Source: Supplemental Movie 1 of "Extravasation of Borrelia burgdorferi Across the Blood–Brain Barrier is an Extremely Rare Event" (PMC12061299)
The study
The authors build 3D microvessels by lining a 150 µm channel in type I collagen gel with human stem cell-derived endothelial cells, either non-tissue-specific (iEC) or brain-specific (iBMEC). They perfuse them with the Lyme disease bacterium Borrelia burgdorferi (Bb) and film how the bacteria and the vessel wall interact under flow.

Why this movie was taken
It is part of the basic description of the perfusion model, here in an iEC microvessel with no enzyme or cytokine treatment described. Endothelial cells are stained with CellTracker deep red (magenta); Bb express GFP (green). The endothelial line is also reported to carry GFP-tagged ZO-1, a junction protein. Single panel, focused on the equatorial plane, so the vessel walls appear as two lines with the lumen between them and the collagen matrix (labelled ECM) outside. Flow runs left to right. Bb are perfused at 5 × 10^6 per mL, wall shear stress 1 dyne/cm². The printed clock runs from 0 to 1 h over 121 frames, about 30 s apart. Scale bar 100 µm.

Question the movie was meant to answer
How do bacteria perfused through the vessel behave in the lumen, at the wall and in the surrounding matrix over time?

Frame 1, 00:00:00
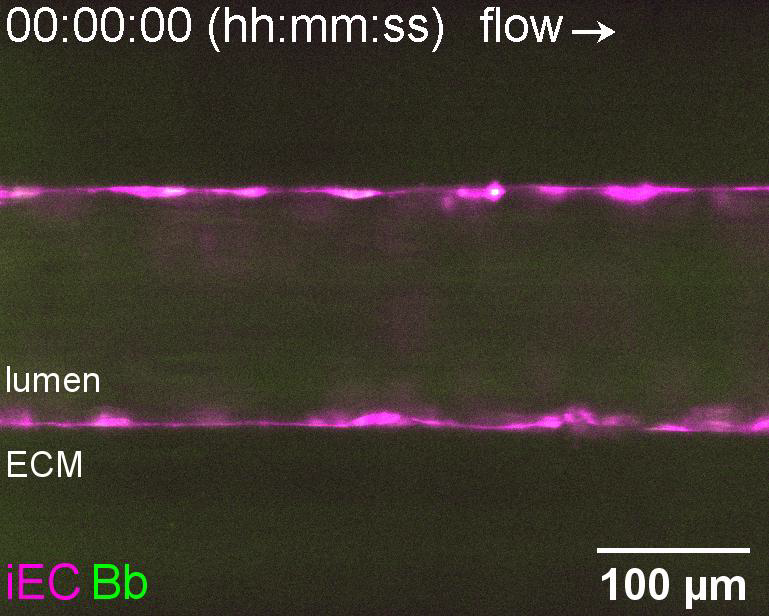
The iEC form a single thin endothelial layer between perfused medium and type I collagen, the barrier that Borrelia must cross to leave a vessel. Each cell spreads into a sheet barely resolved in cross-section, thickening where the nucleus probably sits, and CellTracker shows this along both walls, about 150 µm apart. Neighbouring cells normally seal their borders with junction proteins such as ZO-1 while flow pulls on their luminal surface.

Borrelia is a long, thin spirochete that swims by turning flagella housed beneath its outer membrane, typically at micrometres per second. At 1 dyne/cm², I estimate the mean flow at a millimetre or two per second, so free bacteria should cross this field in well under a second. Only cells that adhere, or enter the matrix, could persist between frames 30 s apart. The experiment asks whether any do.

At time zero the endothelium looks largely continuous, with faint stretches that are probably thin cytoplasm rather than gaps. No distinct bacterium is resolved in lumen or collagen; the lumen's slightly stronger GFP-channel haze may come from bacteria blurred by flow or out of focus. One compact spot on a wall, bright in both channels, could be a rounded or dying cell, ZO-1 signal or an attached bacterium, so GFP signal at the wall needs caution.

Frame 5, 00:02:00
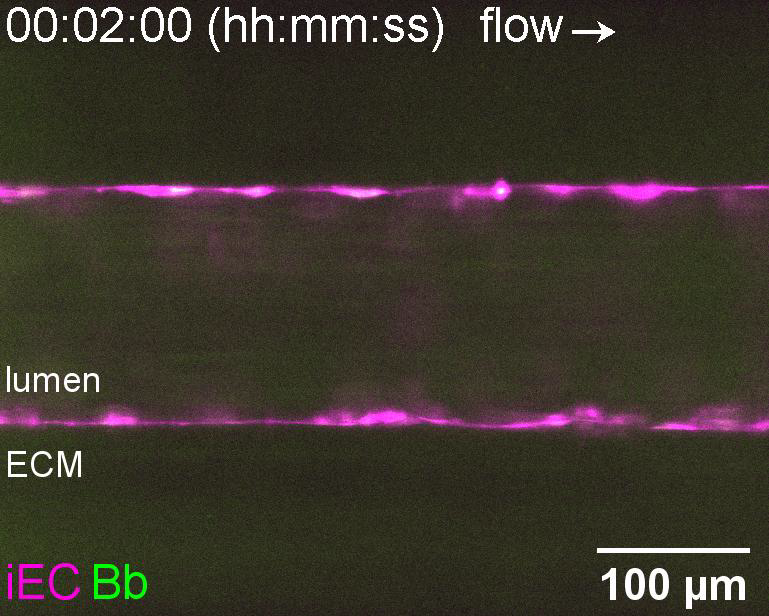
The endothelium holds as an intact lining through the first two minutes, and no *Borrelia* can be seen stopping on it or entering the collagen. Both walls shift a few micrometres downstream together, which is sample or stage drift rather than endothelial migration.

One cell on the wall nearer the ECM label remodels slightly: its irregular, lobed part bulging into the lumen becomes more compact, while neighbouring cells keep their shapes. This is probably local actin-driven ruffling or blebbing, though a small focus change could contribute.

The compact spot on the opposite wall stays fixed relative to its neighbours, so it is anchored against flow. Its strong CellTracker signal favours endothelial material over a lone bacterium.

In the lumen, faint streaks run along the flow and vary between frames. They may be bacteria smeared by fast transit during the exposure, as expected if most are swept through without adhering, but they are too close to the noise to count.

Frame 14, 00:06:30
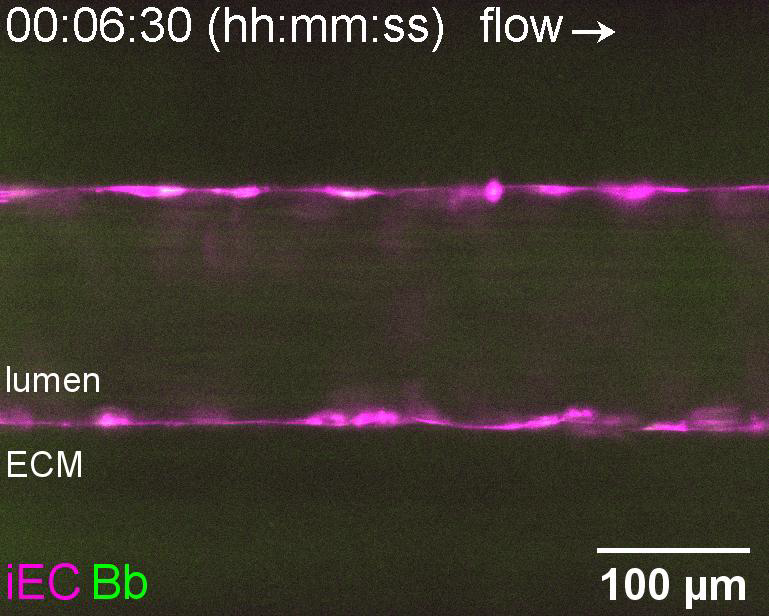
The endothelium keeps lining the collagen without an obvious break while individual cells reshape, and still no *Borrelia* is clearly resolved at the wall or in the matrix. With free bacteria crossing so quickly, this means no persistent attachment is detectable in this plane, not that bacteria never touch the wall.

The compact body on the wall farther from the ECM label elongates across the wall, and its core loses GFP-channel signal relative to CellTracker. The thin endothelial material just upstream also becomes fainter and more diffuse. A rounding cell retracting its edge could do this, though tilting out of focus could too. Its persistent CellTracker signal further supports endothelial material.

On the opposite wall, the lobed cell flattens into a low ridge continuous with its upstream neighbour, and another upstream looks more lobed, probably through cortical actin remodelling. Both walls shift a few micrometres upstream together, reversing the earlier movement and confirming drift rather than migration.

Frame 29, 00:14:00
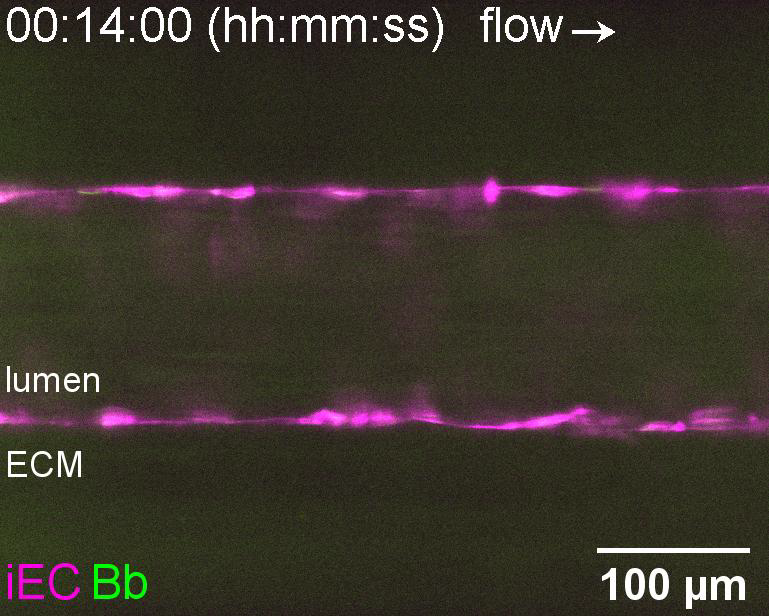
The first *Borrelia* very probably held at the vessel wall appear in this interval, while the endothelium stays intact. On the wall farther from the ECM label, a thin GFP-positive segment with little CellTracker signal appears between frames at 11:00, just upstream of a thick cell, and a second appears at 13:00 between two cells farther downstream. Both persist to 14:00, so neither is a bacterium passing in the stream. Each is roughly 15–20 µm long and lies along the wall, fitting a spirochete tethered by its surface adhesins and aligned by flow. A ZO-1 border coming into focus could look similar. However, the segments appear abruptly, and in the authors' film of this vessel's polar plane the endothelial signal in the GFP channel is grainy and perinuclear, with no outlined borders, so a bacterium is the better reading.

Long, faint streaks along the flow become visible in the lumen between about 10:00 and 13:00, then disappear from 13:30. A brief slowing of flow would make passing bacteria easier to see in this way, though the signal is weak.

The compact endothelial body tapers across the wall but stays anchored, probably still retracting. On the opposite wall, the lobed cells subdivide slightly, consistent with continued cortical remodelling. No bacterium is resolved in the collagen, so there is no visible evidence of crossing.

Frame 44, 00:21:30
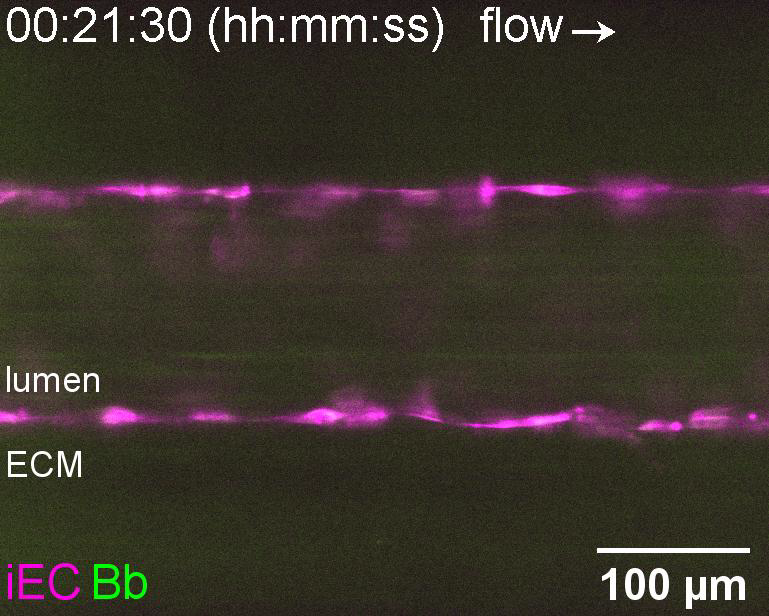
Both attached *Borrelia* give way downstream before they are lost, which is how a bacterium pushed by flow behaves and a fixed cell border does not. The upstream one holds its place to 15:00, lies about 18 µm farther downstream on the luminal face of the neighbouring thick cell at 15:30 and 16:00, and is gone by 16:30. The other holds to 14:30, then a fainter segment sits roughly 15 µm farther along until about 16:00. Flow probably broke some adhesin bonds while others re-formed or slid. In mice, dragging along the endothelium is a recognised step in *Borrelia*'s vascular interactions, although it is much faster there (PMC2542414).

Bacteria passing in the stream are barely detectable. Streaks are nearly absent from 16:30 to about 21:00, as expected when fast flow smears each cell into the haze, and one faint streak over 100 µm long follows the flow at 21:30. None is resolved in the collagen.

The endothelium keeps remodelling slowly. On the wall nearer the ECM label, the lobed cell group consolidates into smoother mounds by about 18:00, probably through cortical actin contraction. CellTracker signal thins between this group and its downstream neighbour by 21:30; this could be stretched cytoplasm or a focus change, so it does not establish a gap. The compact body opposite dims and narrows but stays anchored.

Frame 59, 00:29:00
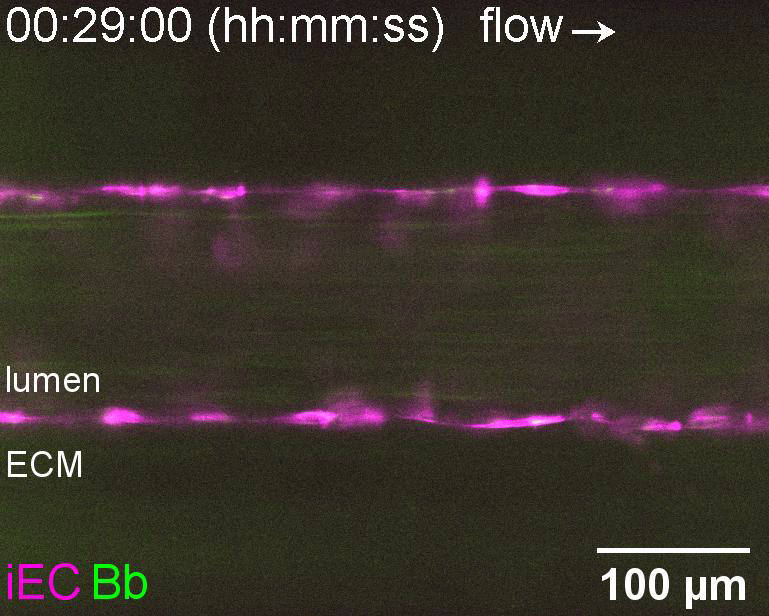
*Borrelia* begins attaching at several places on the endothelium while flow past it is probably slowing. On the wall farther from the ECM label, a GFP-positive segment roughly 20 µm long, absent at 26:00, appears just upstream of the compact body at 26:30 and is still there, fainter and thinner, at 29:00. Another shows intermittently near the upstream edge of the field from about 24:00, and a third comes to rest against a thick downstream cell at 28:00. On the opposite wall a weaker one lies on the elongated cell from 25:00. Each appears within one or two frames and then stays, fitting spirochetes tethered by adhesins better than cell borders drifting into focus.

Long GFP streaks follow the flow from 25:30 and become numerous by 28:00–29:00. Because average GFP signal in the lumen does not rise, slower flow, which spreads each passing bacterium over a shorter path and makes it brighter, explains them better than a higher bacterial density.

A tiny GFP point lies in the collagen about 16 µm outside the wall nearer the ECM label at 23:00–23:30. It could be a bacterium in the matrix, but it is near the noise and was not seen crossing. The elongated cell beside it gains a GFP-bright patch within 30 s at 23:00. The patch lies within its CellTracker signal, so it could be endothelial signal or a bacterium lying on the cell. The lining shows no obvious break.

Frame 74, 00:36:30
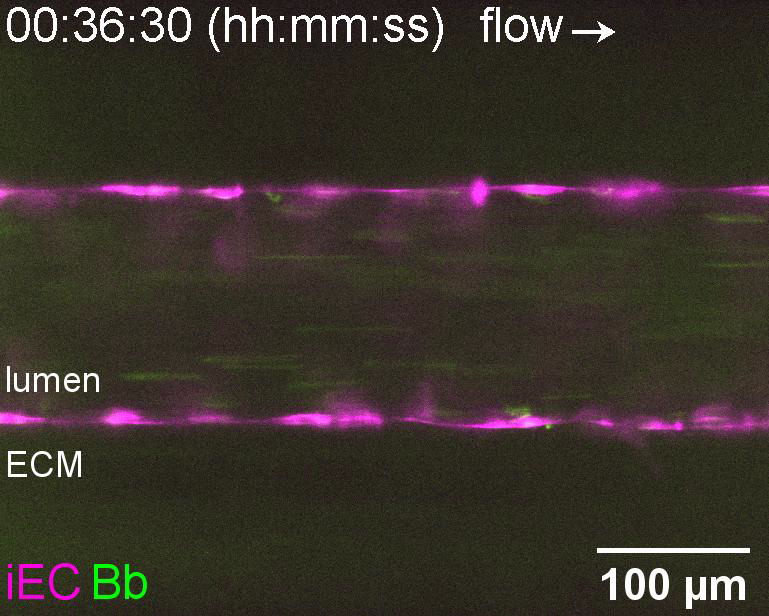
Flow is slowing, and several *Borrelia* hold onto the endothelium against it. Streaks in the lumen shorten from often more than 60 µm to mostly 25–60 µm and sharpen, while average GFP signal there does not rise, so bacteria are moving more slowly rather than arriving in greater numbers. At 35:00 the streak nearest the wall is shorter than one deeper in the lumen, as slower near-wall flow predicts.

On the wall farther from the ECM label, a bacterium appears at 29:30 against a bright cell, settles about 10–15 µm downstream by 30:30 and stays to 36:30. Its upstream end is anchored and the rest bends into the lumen at about 10–35° to the wall. In mouse vessels, stationary *Borrelia* likewise usually have one firmly attached end and a freer one (PMC2408724). Another lies on the compact body from 29:00 to 31:00; one then appears just downstream on the spindle cell at 31:30 and slides about 16 µm along its luminal face by 35:30, probably the same cell creeping with flow. The attachments upstream of the compact body and on the downstream thick cell persist.

A *Borrelia* has probably reached the collagen beyond the opposite wall: a GFP spot lies 16 µm outside the elongated cell at 34:30 and 21 µm out at 35:00. GFP spots also appear near that cell's downstream tip at 31:30 and 32:30, and one stays there from 35:30 to 36:30, but no crossing is seen. The lining remains without an obvious break.

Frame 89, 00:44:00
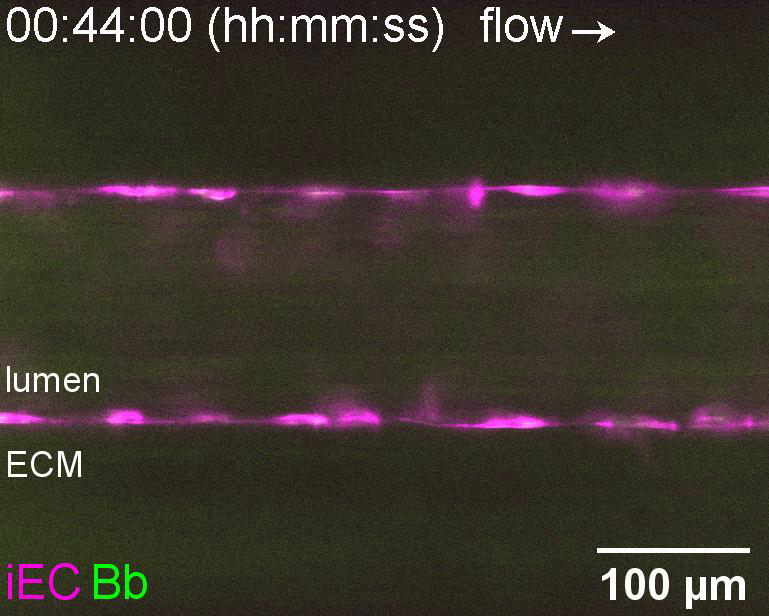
Fast flow abruptly returns between 37:00 and 37:30, and the attached *Borrelia* register the change. Streaks about 30–65 µm long fill the lumen at 37:00 and have merged into haze 30 s later, while average GFP signal rises slightly, so bacteria are blurred by faster transit rather than fewer. Pressure was probably restored at the inlet. At the same moment, the anchored bacterium on the wall farther from the ECM label swings from about 20° to nearly parallel with the wall, and the one on the spindle cell's luminal face is gone. Drag therefore aligns or strips attached cells. The anchored one still holds until 41:00, about 11–12 minutes in all, and is lost by 41:30. The segment upstream of the compact body lasts to 39:00, and one on the downstream thick cell holds to 40:00, then apparently resumes about 20 µm farther along.

*Borrelia* is very probably in the collagen: a crisp bent rod about 12 µm long lies 27 µm beyond the wall nearer the ECM label at 37:30, with a blurred one nearby at 37:00. A rod lies along the elongated cell's downstream tip at 39:00, a spot sits 15 µm outside the next cell at 39:30–40:00, and others lie 32–41 µm deep from 40:30 to 41:30. Repeated sightings beside the same cell border suggest a favoured exit, but these may be separate bacteria and no passage was followed. CellTracker signal thins at that border by 44:00, perhaps as the elongated cell retracts.

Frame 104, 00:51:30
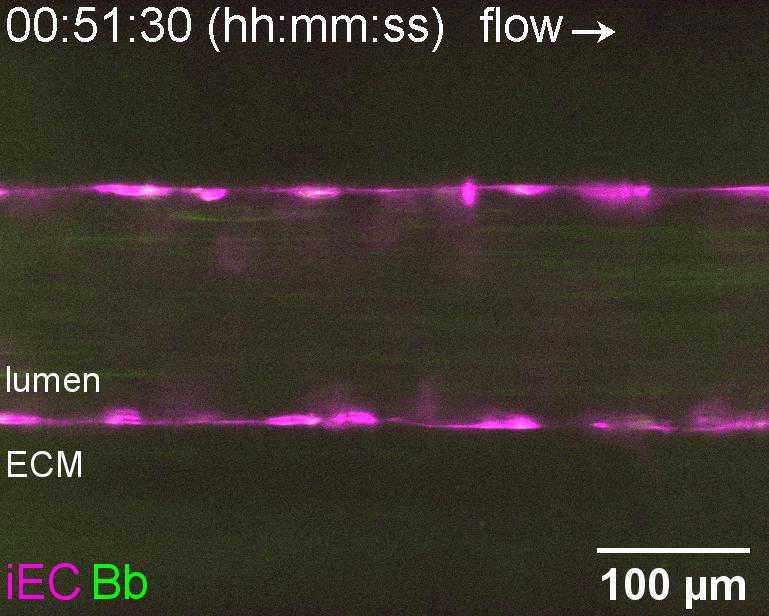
*Borrelia* are very probably inside the collagen on both sides of the vessel. At 45:00 a crisp GFP-positive rod roughly 10 µm long, without CellTracker, lies about 55 µm outside the wall farther from the ECM label and is gone 30 s later. At 48:30 another, about 15 µm long, lies only 16 µm outside the opposite wall, just beyond the elongated cell's downstream tip, and is gone by 49:00. Both lie too far out to be ZO-1 borders, and their brief visibility fits motile bacteria swimming through a thin focal plane.

The endothelium itself is changing at that tip. The elongated cell draws back upstream, and the stretch of very weak CellTracker signal between it and its neighbour widens from about 10 to 25 µm. At 49:30 a GFP-positive segment lies within it, in line with the wall, and is gone by 50:00. Stretched thin cytoplasm or an opening would look alike here, so a bacterium might pass through either, but none was seen doing so.

On the other wall, a segment stays just upstream of the compact body from 45:00 to about 51:00, while the one on the downstream thick cell is lost after 47:00. Faint long streaks return from about 46:30 and are clear by 48:30, often more than 75 µm, showing that flow is slowing again. At 49:00 a short GFP streak hugs the wall nearer the ECM label but is gone by 49:30, fitting a slow near-wall pass or brief tether.

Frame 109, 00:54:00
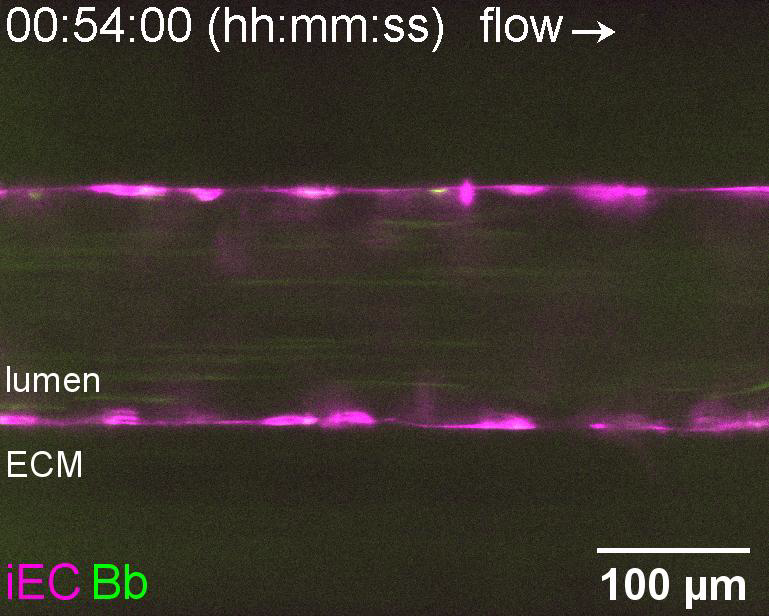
*Borrelia* appears to be tethering to the endothelium again, with two candidates on the wall farther from the ECM label. One, near the upstream edge of the field, is faint from about 52:30, brightens by 53:30 and remains at 54:00 on the lumen side of the lining, so it has held against flow for at least about 90 seconds. The other, a bright GFP-positive segment roughly 10 µm long, sits just upstream of the compact body at 54:00, with fainter signal slightly farther upstream at 53:30, perhaps from the same bacterium creeping downstream.

Candidates rested beside this body from 26:30 and again from 45:00. The protruding cell may slow nearby flow or expose adhesive sites, although one recurring endothelial feature cannot be wholly excluded.

On the opposite wall, a streak about 40 µm long skims a thick cell at 52:30 and is gone by 53:00, fitting a slow near-wall pass. Streaks sharpen from 53:30 while the lumen's average GFP signal does not rise, so flow is probably still slowing rather than more bacteria arriving. None is clearly resolved in the collagen. The endothelium barely changes, and the weakly stained stretch downstream of the elongated cell persists.

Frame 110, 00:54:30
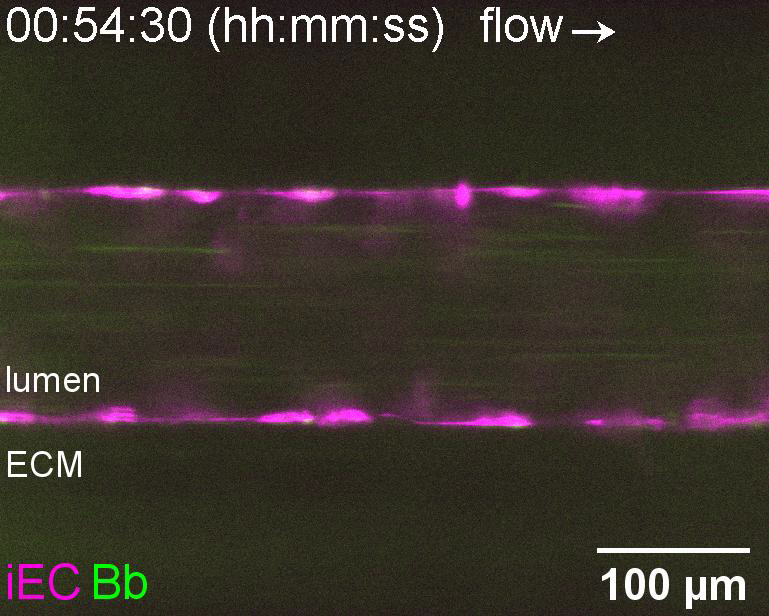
The brighter of the two tether candidates does not last. The GFP-positive segment just upstream of the compact body at 54:00 is gone 30 s later, and the one near the upstream edge is now barely visible. If these were *Borrelia*, shear may have broken their adhesin bonds. However, the walls also lie about 4 µm closer together and the compact body looks shorter and rounder. The imaged plane may therefore have slipped off the equator, or the vessel may have narrowed slightly with pressure, so a bacterium or ZO-1 border leaving focus is equally possible.

Bacteria probably continue to stream through. A streak about 100 µm long runs well inside the lumen, while one of roughly 25 µm lies several micrometres off the wall farther from the ECM label, beside a thick cell. That difference fits slower near-wall flow, and one frame cannot show whether the short one is touching the cell.

The endothelial lining persists, and no bacterium is resolved in the collagen.

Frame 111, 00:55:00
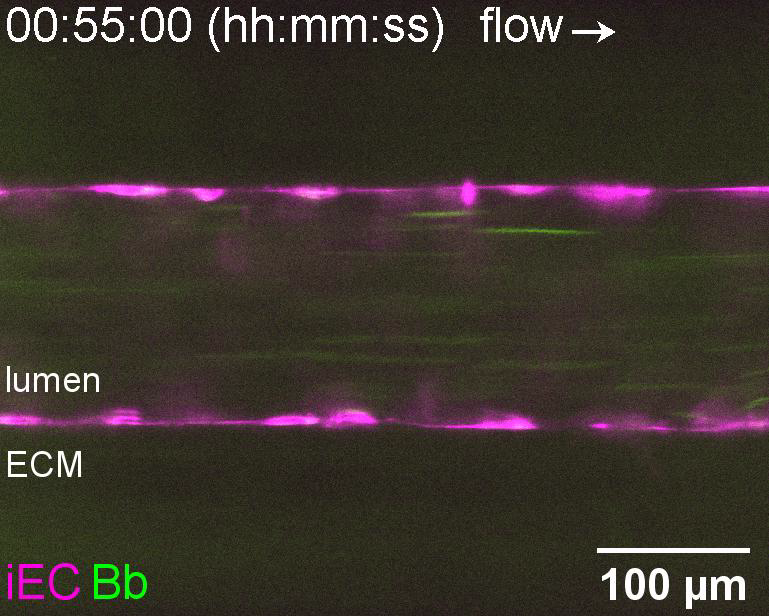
The walls return to their earlier spacing, about 4 µm farther apart than 30 s before, and cells on both walls shift back downstream by about 3 µm. The narrowing was therefore a brief focus or sample disturbance, or a pressure fluctuation, rather than lasting vessel contraction. Neither tether candidate on the wall farther from the ECM label reappears with it. That makes release of *Borrelia* into the flow somewhat more likely than simple loss of focus, though the plane may not be exactly the same.

Two bright GFP streaks near the compact body show bacteria in transit: one about 40–60 µm long lies roughly 16 µm from the wall, and one about 80 µm long lies roughly 27 µm away. The longer track farther from the wall fits the steep velocity gradient of near-wall flow.

On the opposite wall, a short oblique streak near the downstream edge may be a bacterium deflected over bulging cells. Faint GFP signal persists between two cells there, either a weak tether or endothelial signal. None is resolved in the collagen.

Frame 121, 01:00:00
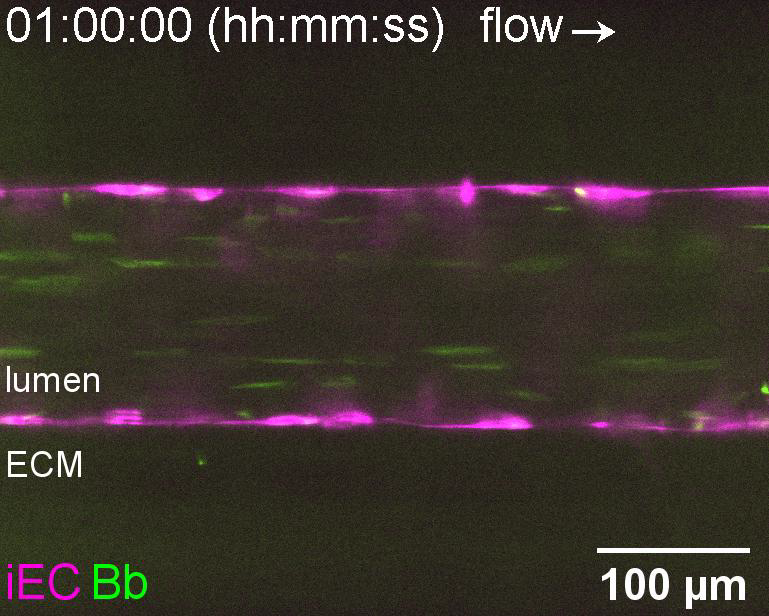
Flow through the vessel keeps slowing, so *Borrelia* stay longer near the endothelium. Lumen streaks shorten from roughly 75 µm or more at 55:00 to mostly 25–45 µm at 01:00:00, even well away from the walls, probably because the driving pressure is falling. Average GFP signal in the lumen does not rise, so their greater number and brightness mainly reflect less motion blur. Shear has probably dropped below 1 dyne/cm², easing contact with the wall: GFP spots or short bodies touch thick cells on both walls in frame after frame from 57:00, mostly for 30 s at a time. A bright body at the downstream edge, about 22 µm inside the lumen, holds from 57:00, perhaps on an out-of-plane cell.

*Borrelia* are very probably in the collagen on both sides. Beyond the wall nearer the ECM label, a rod 22 µm out at 58:30 appears longer and tilted at 59:00. Beyond the opposite wall, a bright bent rod about 15 µm long lies 20 µm out, next to a thick cell, at 59:30, after a fainter spot 17 µm out nearby at 58:00. Far upstream, a point about 20–25 µm beyond the wall nearer the ECM label shows at 59:30 and 01:00:00.

No crossing was seen. The lining is otherwise continuous, but the weakly stained stretch downstream of the elongated cell is now about 30 µm long, and a thinned or open site there cannot be excluded.

